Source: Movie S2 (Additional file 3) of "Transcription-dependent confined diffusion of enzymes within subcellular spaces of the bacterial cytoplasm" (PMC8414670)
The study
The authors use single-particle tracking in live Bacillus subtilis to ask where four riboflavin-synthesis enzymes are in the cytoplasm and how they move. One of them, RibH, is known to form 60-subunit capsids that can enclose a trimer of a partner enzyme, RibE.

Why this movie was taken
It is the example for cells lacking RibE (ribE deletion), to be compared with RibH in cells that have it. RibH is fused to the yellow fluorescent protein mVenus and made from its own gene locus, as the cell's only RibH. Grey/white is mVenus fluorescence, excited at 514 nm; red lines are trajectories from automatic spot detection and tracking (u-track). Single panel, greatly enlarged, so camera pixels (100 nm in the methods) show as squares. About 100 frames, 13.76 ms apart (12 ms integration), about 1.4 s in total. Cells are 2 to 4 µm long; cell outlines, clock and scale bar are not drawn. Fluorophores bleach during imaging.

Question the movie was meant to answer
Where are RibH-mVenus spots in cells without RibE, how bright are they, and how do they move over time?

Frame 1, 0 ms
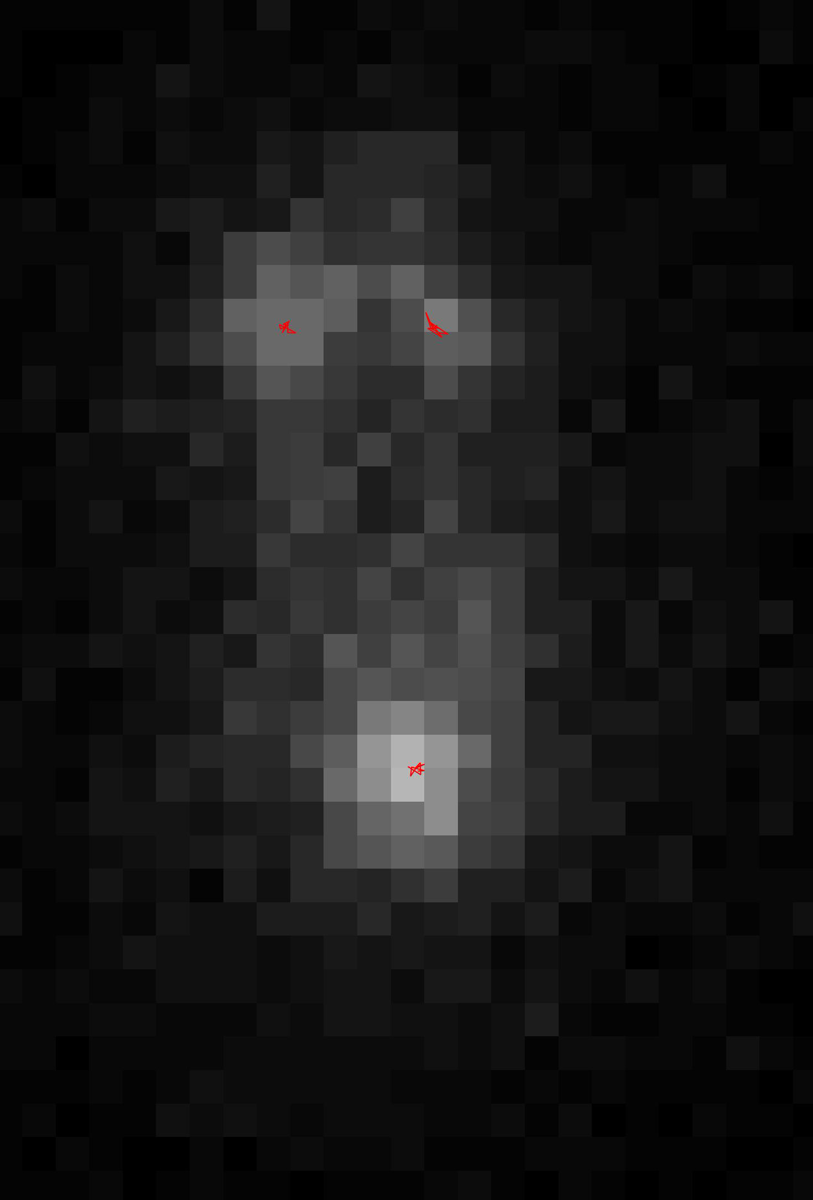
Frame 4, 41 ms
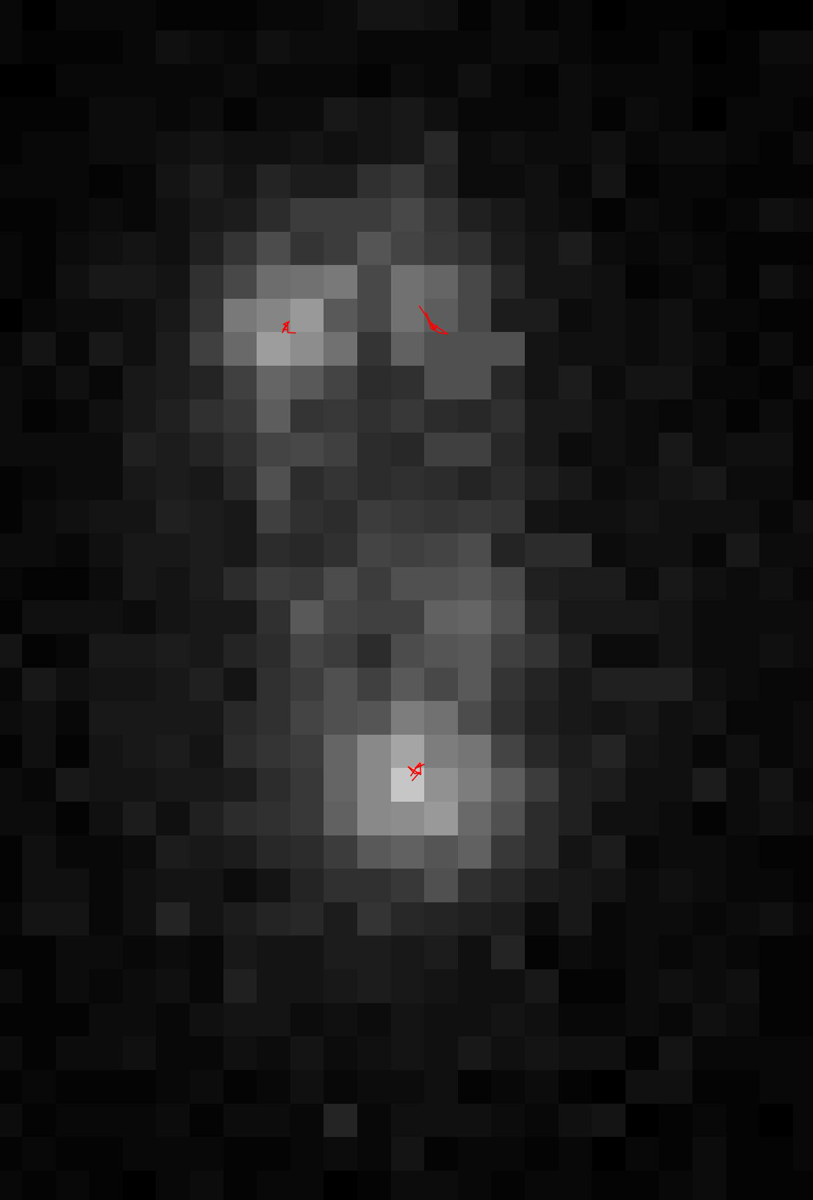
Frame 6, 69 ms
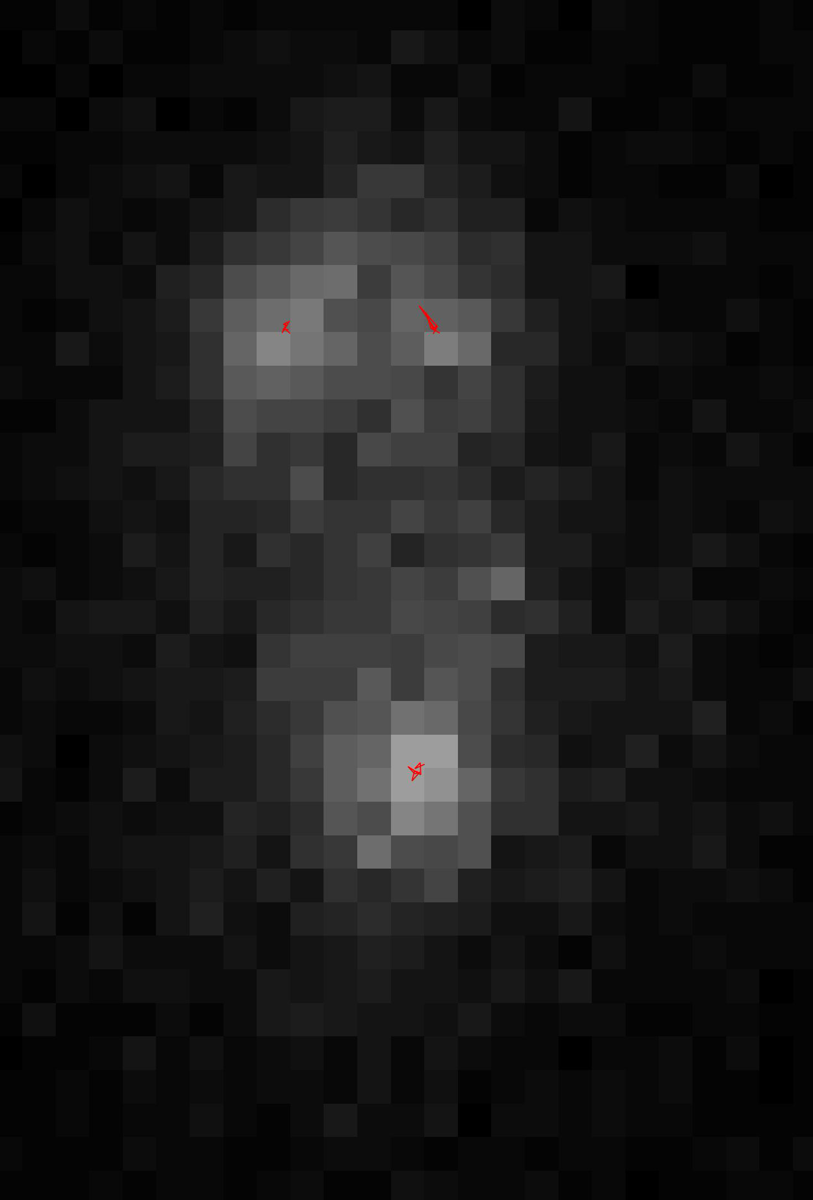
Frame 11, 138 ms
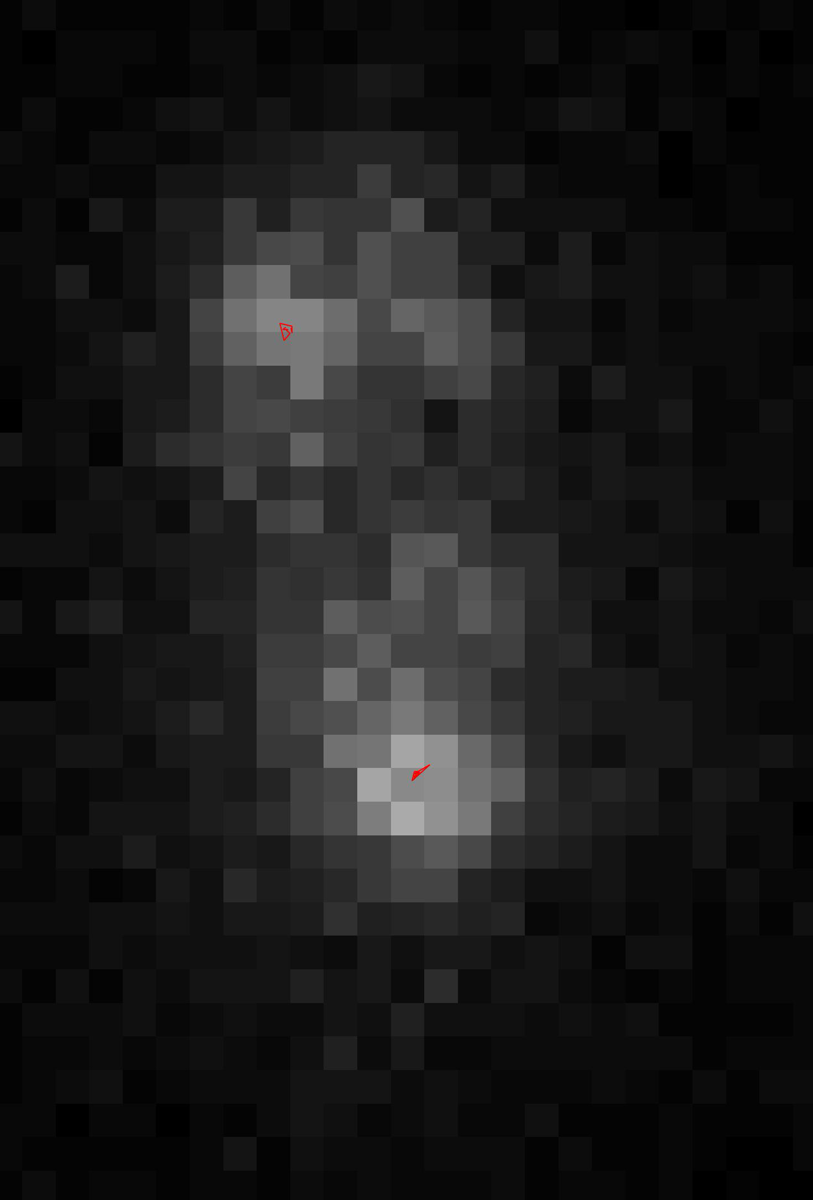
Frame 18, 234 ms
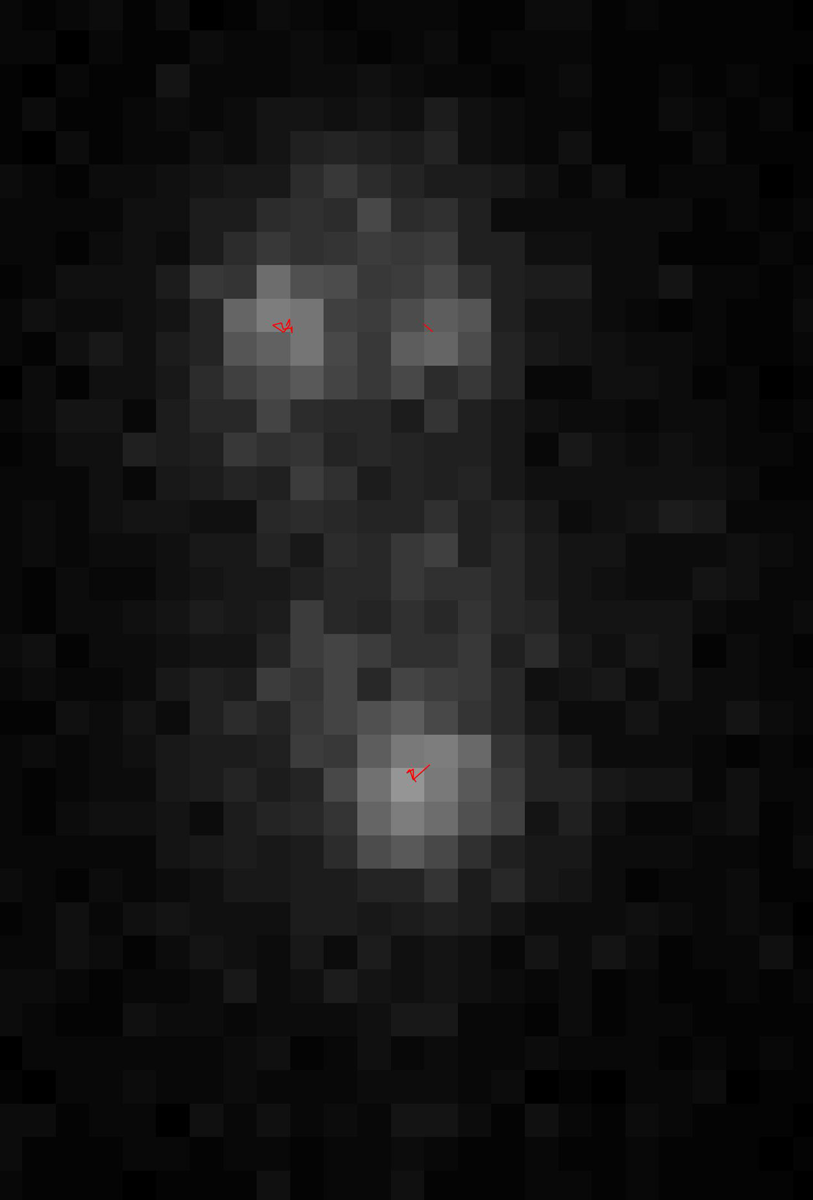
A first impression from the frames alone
Two RibH assemblies stay pinned for 1.38 s without RibE, with no visible growth of displacement. Seen: both spots stay within tens of nanometres of their starts, about 1.4 µm apart, from 0 to 1376 ms, and their short trails fall back over the same area. Known from the cited work: in cells with RibE the RibH class assigned to capsids diffuses at about 0.37 µm²/s and the slowest class at about 0.09 µm²/s. Inference: crowding that merely slows a 15 nm shell does not fit. Attachment (ribosome, membrane or other structure), a solid aggregate of fusion protein or unfilled shells, or many shells trapped together so that only their centre is still could each explain it. A role for RibE in keeping RibH mobile is possible, but one cell cannot show it.

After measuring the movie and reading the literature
Two near-motionless RibH clumps, already reported as aggregates
In one bacterium lacking RibE, two bright clumps of the RibH enzyme stay put to within about measurement error for 1.4 seconds, which the source paper already says about this very movie, calling them probable protein aggregates.

RibH builds 60-subunit shells around its partner RibE. The first reader noticed that two bright RibH-mVenus spots in a cell lacking RibE do not move for 1.38 s, and asked whether they are aggregates, tethered shells or a trapped crowd.

What is untested comes first. There is one cell, no brightness-matched wild-type movie, no fixed-cell or second-tag control and no electron microscopy, so the cause is not established here.

The observation holds for 2 of 2 named spots. Fitted in all 101 frames, they scatter by 14-23 nm per axis, and their mean squared displacement is the same at 14 ms as at 1.1 s. Their separation is as stable, so drift conceals nothing. Simulated stationary spots scatter almost as much. 'No growth' is not exact: both spots show a small excess of 203 and 295 nm2, above about 99% of static simulations and equivalent to about 1e-4 um2/s; 1e-3 is rejected for both. The method sees motion: inserted spots diffusing at 0.01-0.09 um2/s gave displacements 34 to 280 times larger than an inserted static spot. Other tracked places in the cell were short-lived.

Movie S1, with RibE, has longer trails and no comparably fixed spot, but it is dim and bleached, and my fits there did not hold. It is a weak contrast.

A single slowed shell is excluded. An aggregate is the simplest remaining reading, and E. coli aggregates are similarly slow, about 4-5e-4 um2/s. A crowd of mobile shells is less likely but not excluded. If each pocket were 150 nm or more in half-width, both spots together would need more shells than the roughly 65 that 3,600-4,000 RibH copies could make. In a 100 nm pocket, about ten would do. Tethering also remains possible.

All of this is essentially in the source paper. It cites this movie for 'highly fluorescent spots that appeared almost immobile' and proposes large aggregates. Its population data go further: the slow class rises from 4.5% to 18.4% across 76 and 79 cells, confined maps become punctate, and a 1500 ms dwell component appears when long-lived outliers are kept. The authors removed those outliers as obvious aggregates.

What is left as new is a displacement limit for two spots. It is not a new phenomenon. That RibE keeps RibH mobile is compatible with the paper's population data but cannot be decided from this cell.

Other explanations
1. Compact crowd or condensate of mobile shells, only the centroid still (about 15%). For: fitted sigma 147 and 173 nm, wider than an estimated, unmeasured 90-100 nm PSF; the small excess MSD could be such averaging. My first simulation seemed to exclude this, but finer runs do not: with D = 0.293, about 8-12 shells suffice in a pocket of half-width 100 nm, 43-63 at 150 nm and 116-169 at 200 nm. Reported RibH copies, 3,600-4,000 per cell, would make about 60-67 shells in all (arithmetic; RibE-containing cells). So loose pockets of 150 nm or more for both spots exceed supply, tight ones do not. Something would still have to hold a crowd in a tight pocket.
2. Assemblies tethered to membrane, polysomes or nucleoid (about 12%). For: A lies to one side of the cell; chromosomal loci are cited at about 1e-4 um2/s. Against: the paper argues from rifampicin (Fig. 5) that polar confinement is not membrane binding, but in RibE-containing cells. Attachment to objects moving at 0.03 um2/s is excluded.
3. Dead or frozen cell (about 2%). Viability is not shown.
4. Artefact (about 1%): background pinning, repeated frames, drift, tracker smoothing. Excluded in checks.

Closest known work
PMC8414670 (source, opened): same movie, same observation, same aggregate explanation, with population data. Left over: only a displacement limit for these two spots.
PMC3636022 (passages opened): E. coli protein aggregates at about 4-5e-4 um2/s, confined to nucleoid-free poles; similar slowness, different protein and organism.
PMC9048828 (passages opened): same laboratory on RibT and RibH; gives RibH about 3,600-4,000 copies; passages read do not treat RibH spots without RibE.
PMC9827431 (passages opened): review of RibH slow at poles, RibE-containing cells.
PMC4123723, PMC5966378 (not opened, abstracts): aggregating proteins or complexes reach poles by nucleoid occlusion.

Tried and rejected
- Common motion: relative MSD flat, A/B position correlation 0.10-0.11. Duplicate frames: none. Fit pinned by haze: inserted moving spots are recovered as moving.
- My own earlier claim that a mobile crowd needs 100-300 shells per spot: withdrawn. It held only for wide pockets.
- Perfect immobility: not supported; excess 203 and 295 nm2. Shape change or uneven bleaching in a broad spot could also cause it.
- Weaker paired spot C: not usable, scatter 84/97 nm with width often at its limit, trail in 16 frames.
- Fitting fixed spots in Movie S1: uninformative, no fit held.
- Searches on lumazine synthase, cages, tag clustering and RibH foci found no independent report of RibH spots without RibE.

